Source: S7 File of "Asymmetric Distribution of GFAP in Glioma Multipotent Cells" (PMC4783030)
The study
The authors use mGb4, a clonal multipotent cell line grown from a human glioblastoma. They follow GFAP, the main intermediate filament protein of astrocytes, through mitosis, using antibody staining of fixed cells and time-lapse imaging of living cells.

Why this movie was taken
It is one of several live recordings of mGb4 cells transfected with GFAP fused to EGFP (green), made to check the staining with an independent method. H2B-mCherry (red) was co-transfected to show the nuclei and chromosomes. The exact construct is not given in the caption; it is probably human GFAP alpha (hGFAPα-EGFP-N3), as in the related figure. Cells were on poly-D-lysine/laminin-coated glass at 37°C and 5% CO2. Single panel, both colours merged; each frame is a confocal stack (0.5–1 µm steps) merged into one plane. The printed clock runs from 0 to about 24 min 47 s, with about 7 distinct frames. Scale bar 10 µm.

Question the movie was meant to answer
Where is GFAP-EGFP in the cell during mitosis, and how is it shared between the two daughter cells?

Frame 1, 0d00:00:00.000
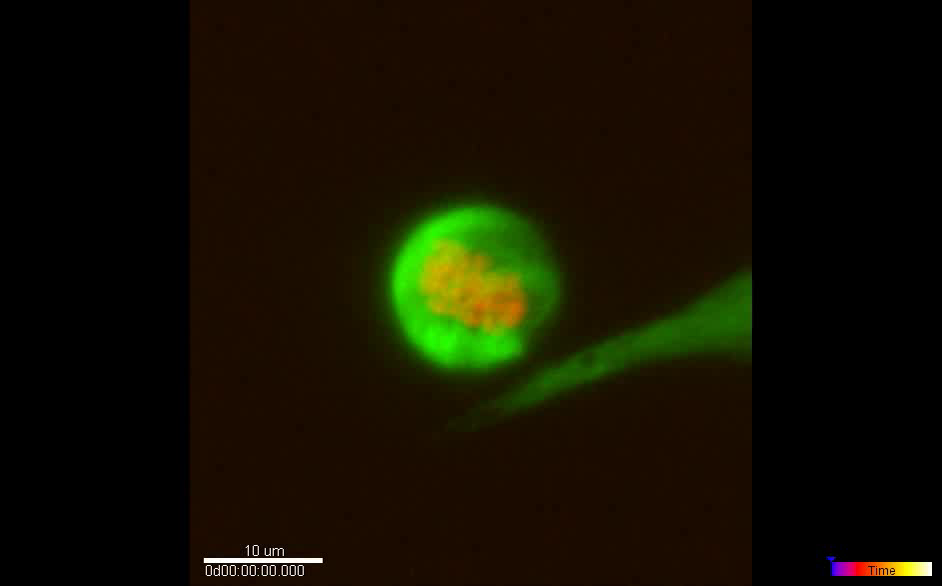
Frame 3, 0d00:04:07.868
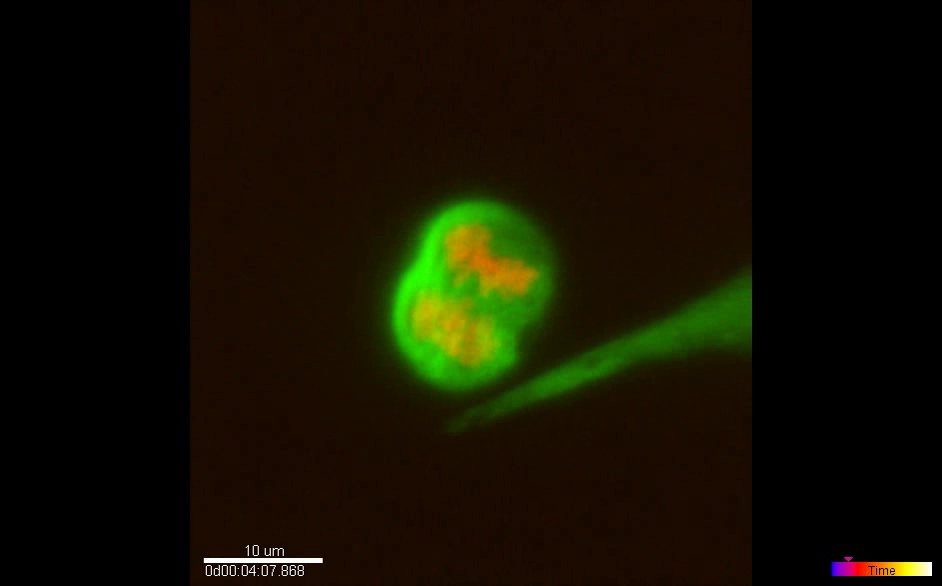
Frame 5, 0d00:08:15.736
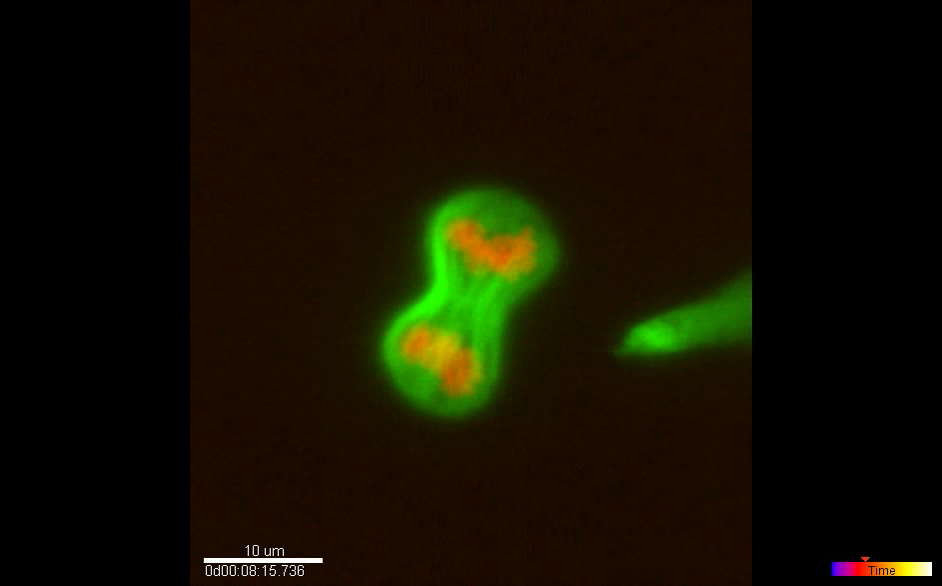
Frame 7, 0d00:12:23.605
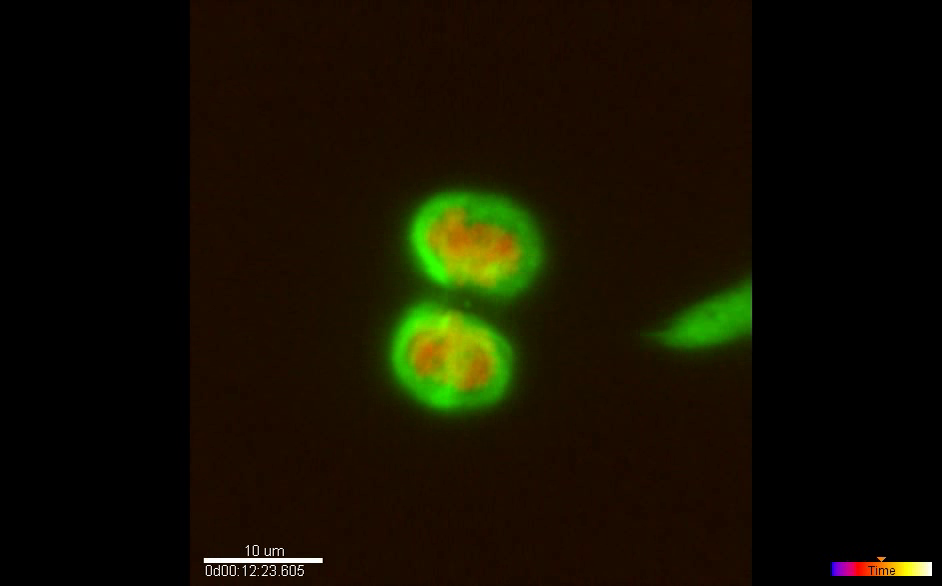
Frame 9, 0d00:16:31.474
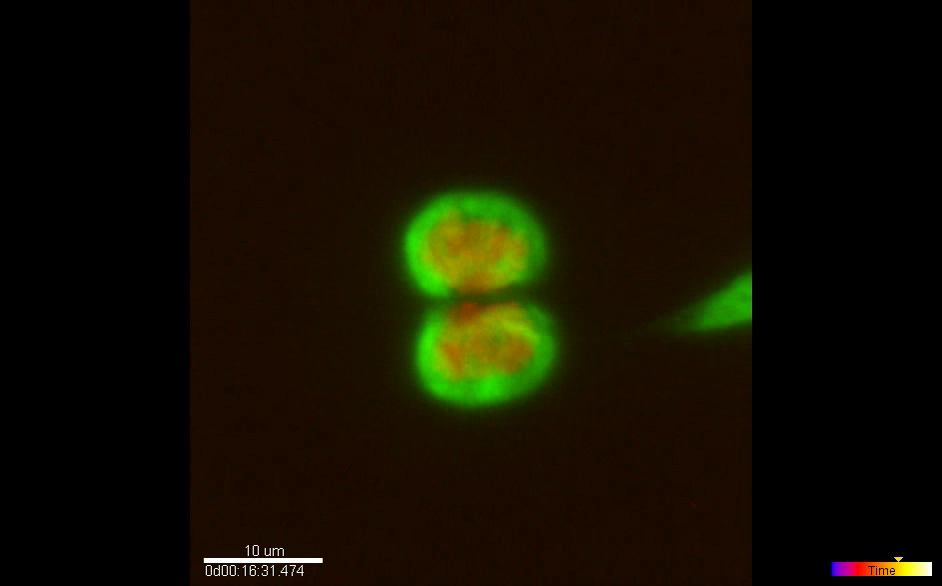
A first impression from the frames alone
A one-sided GFAP network is shared equally, because its bias runs parallel to the spindle axis. Seen: the mother carries GFAP-EGFP as a strong one-sided crescent at 0:00. By 8:16 this is a flank band running lengthwise through the furrow into both halves. From the earlier measurements, the two daughters differ by no more than about 6% from 12:24 onward, although the half near the neighbour held about 15-20% more at first. Inference: an uneven network need not give unequal inheritance. What may matter is the angle between the GFAP bias and the spindle, so the same polarised network could be shared equally or unequally depending on spindle orientation. This gives a simple geometric explanation for why sibling divisions in this clone range from equal to strongly one-sided. One cell cannot establish it.

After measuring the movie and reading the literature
A lopsided filament cap can be split equally
In one of six filmed glioma cell divisions a strong one-sided cap of the filament protein GFAP was cut in half and shared equally, whereas in three others a cap sitting over one end went mostly to one daughter; the movie first flagged is too weakly lopsided to test the idea.

What speaks against the claim comes first. The flagged movie, S7, cannot test it, and the two decisive tests, 3D angle against share in unselected divisions and turning the spindle, cannot be run on these merged images.

In S7 the left flank is brighter (147 against 112) and runs lengthwise through the furrow. The daughters match within about 6% from 12:24 to 20:39; at 24:47 they touch and the ratio is uncertain, 0.79-0.93. But the mother is hardly polarised, its offset 0.06-0.08 of a radius, and its net bias is oblique, 45-58 degrees to the spindle. A nearly even cell giving nearly even daughters is no surprise.

The informative cell is S10, 1 of 5 other movies opened. Its mother has a strong cap, with cortical halves differing 4.4-fold, at 66-90 degrees to the division axis depending on frame and axis choice. The furrow cuts the cap. The daughters differ by 1-6.5% at frame 10, but up to 12.3% at frame 9 and 15.1% at frame 12 with shifted lines, all below the paper's 20% cutoff. In 3 of 5 (S4, S5, S11) the cap lies 3-15 degrees from the axis and the richer daughter gets 0.69-0.80, close to the 0.67-0.82 already on its side. In S5 this bias was stable through frames 1-39.

S6 goes against a simple angle rule: its rounded body is weakly biased at 40-59 degrees, yet one daughter ends with 84-86%. Counting a GFAP-rich process on that side gives 80-83%, so position still fits but cap angle does not.

What is seen is that GFAP ends up where it already was relative to the cut. That spindle orientation causes the range in this clone is untested. Four strongly polarised cells, chosen by outcome, give a 1 in 4 chance of this ordering. The paper's 92-97% symmetric score and its panels suggest most equal divisions are simply unpolarised (inference).

The paper notes bias before cytokinesis and offers no geometry, but S9 File prints the bisected S10 cap at 1.93%. The same rule is already shown, with perturbation, for hepatocyte apical domains (PMC3866089). What remains new is the cargo, GFAP, in a handful of cells: a new case of a known kind.

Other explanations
1. S7 is simply a nearly symmetric cell (about 85% for S7). For: offset 0.06-0.08, metaphase halves 46/54 along the axis. Against: its left flank is 17-31% brighter.

2. Strength of polarity, not angle, is the main cause in the population (about 60%). For: the paper scores 92-97% of fixed divisions symmetric, and its symmetric panels mostly show GFAP around both daughters. Against: S10, 1 strong cell shared equally.

3. A GFAP-rich process or contact kept by one daughter sets the share (about 30%; likely the main cause in S6). For: S6, where the body predicts 0.53-0.56 and the process brings it to 0.80-0.83. Against: S4 shows no such process at division. Not testable as a cause.

4. Active redistribution evens the daughters (about 15%). For: S7 goes from 46/54 to 50/50 by 12:24. Against: 4 points, the size of split and mask error; S4, S5 and S11 shares change by no more than 4 points.

5. Projection, display or masking artefact (about 15%). For: absolute values depend on background: S4 frame 3 gives 38%, 53% or 67% deviation with background 10, 20 or 30, which brackets the paper's 62.57% for the frame at the same clock time. Fixed circles wrongly gave S10 0.34/0.66. S10 has 26 saturated green pixels at frame 10. Against: the direction of unequal and equal outcomes agrees with the paper's labels in all six movies.

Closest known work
Nearest opened: PMC3866089 (passages), hepatocytes. Spindle orientation decides whether the furrow bisects the apical domain (symmetric inheritance) or misses it (asymmetric); Par1b loss increases bisection. The same geometric rule, shown with perturbation. Different: a membrane domain, not a filament network, and not glioma. What is left as new is only the cargo: GFAP, with 1 bisected cell against 3 aligned cells.

PMC5706957 (passages): neuroblast spindle aligned with polarity so that determinants are segregated; same rule, other cargo.

PMC4783030 (source, opened): same movies; reports unequal inheritance and prior bias, not the angle.

PMC6744490 (passages): wild-type vimentin is shared nearly evenly, bundled tail mutants unequally; GFAP is peripheral in mitotic U-251 cells. Same protein family; no angle rule in the passages read.

PMC1750924 (passages): aggresomes with vimentin cages sit at one pole and go to one daughter.

PMC12706016 (passages): unequal mitochondrial segregation, mechanism unclear.

PMC3785970: abstract only, spindle orientation review.

9 searches found no paper stating the rule for GFAP or another intermediate filament. The other team cited by the source (ref 42) was not identified.

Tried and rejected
Fixed circles for S10 daughters (0.34/0.66): rejected because the overlay missed the left daughter's bright cap; line splits used instead. Splitting S7 frames 3 and 5 at the minimum-intensity bin (0.46, 1.29): rejected, the bin was at the search edge or off the furrow. First S7 background read 0; repeated with 11, same conclusion. S6 by eye was first taken as agreement; measuring it showed that the body angle does not predict its share. S7 daughters merge at 24:47, so a hand line was used.

